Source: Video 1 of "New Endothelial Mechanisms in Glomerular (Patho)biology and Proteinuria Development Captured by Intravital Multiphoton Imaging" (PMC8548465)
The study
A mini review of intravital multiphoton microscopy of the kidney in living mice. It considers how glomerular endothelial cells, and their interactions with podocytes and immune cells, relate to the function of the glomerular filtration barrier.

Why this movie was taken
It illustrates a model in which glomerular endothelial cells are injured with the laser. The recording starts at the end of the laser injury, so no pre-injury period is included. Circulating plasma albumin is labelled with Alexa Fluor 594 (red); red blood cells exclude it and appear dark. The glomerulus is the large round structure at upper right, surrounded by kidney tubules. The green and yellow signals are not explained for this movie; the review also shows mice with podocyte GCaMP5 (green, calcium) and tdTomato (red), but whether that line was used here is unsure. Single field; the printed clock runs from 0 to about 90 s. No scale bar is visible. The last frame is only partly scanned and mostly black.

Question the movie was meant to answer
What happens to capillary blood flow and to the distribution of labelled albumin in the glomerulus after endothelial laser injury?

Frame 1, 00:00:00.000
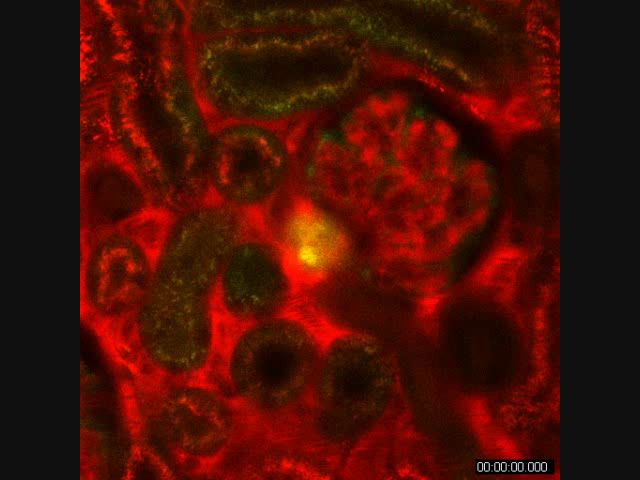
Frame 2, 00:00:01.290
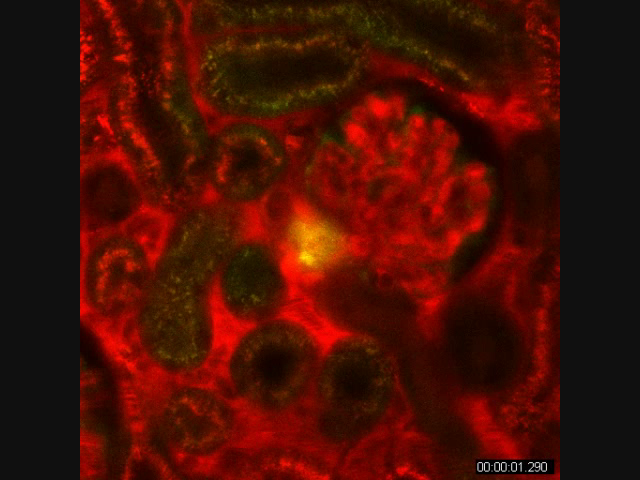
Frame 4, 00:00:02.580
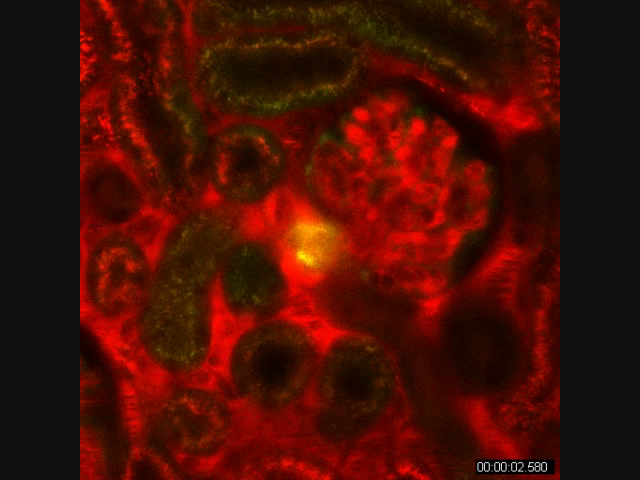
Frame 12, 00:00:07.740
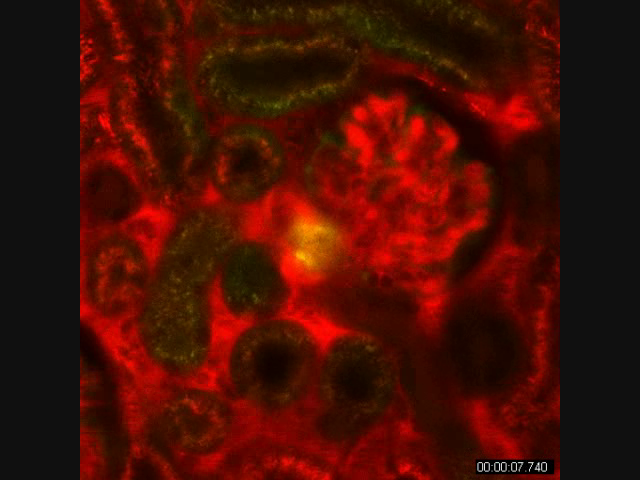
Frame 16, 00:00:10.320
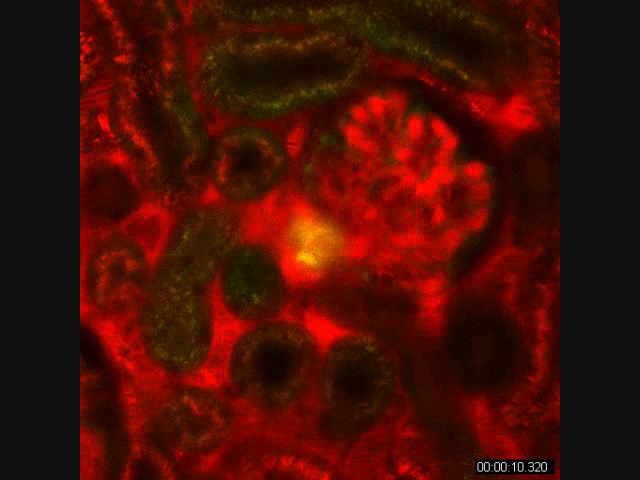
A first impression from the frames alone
Apparent injury focus lies beside the tuft, yet Bowman's space fills without a front from it. Seen: the persistent glow sits at or just outside the tuft edge, possibly near the vascular pole, and does not spread, while the distant crescent fills evenly. Inference: if the glow marks the laser spot, plasma could enter through a small breach in the pole or capsule and mix rapidly, or vascular-pole injury could alter pressure and barrier function across the tuft. Leakage over the damaged capillary wall alone is not the only route. The true target is not stated.

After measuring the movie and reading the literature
Far side of glomerulus fills without visible front
In one mouse kidney filter injured by laser at its edge, plasma albumin appeared along the visible far part of the surrounding urine space nearly all at once, with no detectable sweep from the injured spot, although where the albumin crossed cannot be told from this single optical plane.

After laser injury to the glomerular endothelium, does albumin enter Bowman's space from the injured spot or across the tuft more widely? This cannot be settled here: there is one glomerulus, one optical plane, no pre-injury frames and no control. What can be tested is whether the visible urine space fills outward from the injury.

The glow is real and stationary; it fades and does not spread over 90 s. Strong local autofluorescence is a known sign of laser injury in glomeruli, so the glow is probably the laser mark; that is inference. The reader was wrong that the target is not given: Figure 2A places an asterisk between glow and tuft. The 'Before' panel cannot show that the glow came first, because by eye it is movie frame 2, at 1.29 s.

The far crescent fills almost together. All 53 blocks brighten, and 51 of 53 reach a fifth of their rise within 5 s of the 25 s median. Tubule lumen and interstitium do not brighten this way. Added artificial delays were recovered. However, the blocks amount to 8 independent sectors, and at that level a front faster than about 12 um/s remains possible. Slow spread is excluded in this plane; fast mixing is not.

Close to the injury the reader's 'no front' fails. A strip below the asterisk brightens progressively over about 19 um in 33 s, in 5 of 24 directions, and drift cannot explain it. Similar ordering appears at two of ten control origins, both next to the crescent, so it is not proof of a breach. One flickering patch between glow and tuft goes permanently dark, as a blocked vessel might; neither a clot nor the vascular pole is shown.

The most likely reading, at about even odds, is leakage over much of the tuft after disturbed perfusion. A single breach with rapid mixing remains the main rival. A fast z-stack through injury onset would decide.

The source paper already shows the injury site, the remote leakage and the microthrombi, and argues for altered pressure and flow; Figure 1 does not show this glomerulus. The nearest independent study reports leak rising locally around the lesion, without timing across the urine space. The same laboratory's repair study placed ablations away from the pole. What is left as new is a modest measurement in one glomerulus: near-synchronous filling of the visible far crescent, with a slow spread beside the injury.

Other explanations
1. Single breach at pole or capsule with fast mixing (0.3). For: local brightening spreads down from the injury in 5 of 24 rays; fast flow is within the interval. Against: no in-plane lag found.
2. Distributed leak plus a small local breach (0.25, inside the 0.5 above). Fits everything; cannot be separated from distributed leak alone. Against: ordered rays also occur at 2 control origins near the crescent with no known injury.
3. Optical or display artefact such as focus change or blur from brighter capillaries (0.1). Against: a tubule lumen stays 56-64 and interstitium does not rise while the crescent gains 100-190 levels. Blur probably adds next to capillaries.
4. Slowed filtration letting albumin build up (contributor, 0.3). Fits the near-linear rise; flow not measured.
5. Glow is a pre-existing autofluorescent or juxtaglomerular structure (0.2). It is in the 'Before' panel, but that panel matches movie frame 2 by eye, which by the caption is after injury, so it does not decide.

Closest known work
Nearest: PMC8548465 itself (opened): same glomerulus, injury site, remote leakage and flow-based mechanism. New here: only the timing across the crescent and the local spread.
PMC9550881 (opened, passages): two-photon laser injury inside mouse glomeruli; strong local autofluorescence; tracer rises locally at the injury at once and is overexposed by 15 min; leakage called a mechanical consequence. Same: glow and rapid leak; supports a local-leak reading. Differs: no timing across the urinary space.
PMC8262275 (opened, passages): same laboratory, ablation of 1-2 glomerular endothelial cells for 5 s, away from the vascular pole, repair over days. Differs: target and time scale.
PMC8765042 (opened, passages): Alport mice with microthrombi and albumin leakage; chronic, no laser.
The review's references 12 and 14, cited for laser injury and occlusion, were not found in the open search; prior kinetics there cannot be excluded.

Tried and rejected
'Before' panel as proof that the glow pre-dates injury: rejected, it looks like frame 2. Slight reverse gradient (far side first): dropped, the sector bootstrap spans zero. Tuft-wide loss of flicker as a flow measure: not used, the tubule control also falls (0.172 to 0.116); only the patch at the injury stands clear. Inside-out gradient across the crescent: no relation with distance from tuft. Early t10 (9.7 s) in the 140-160 deg sector: 79 px beside bright capillaries, not trusted. Local spread as drift: rejected. Local spread as unique to the injury: not supported. Juxtaglomerular autofluorescence search: nothing decisive.

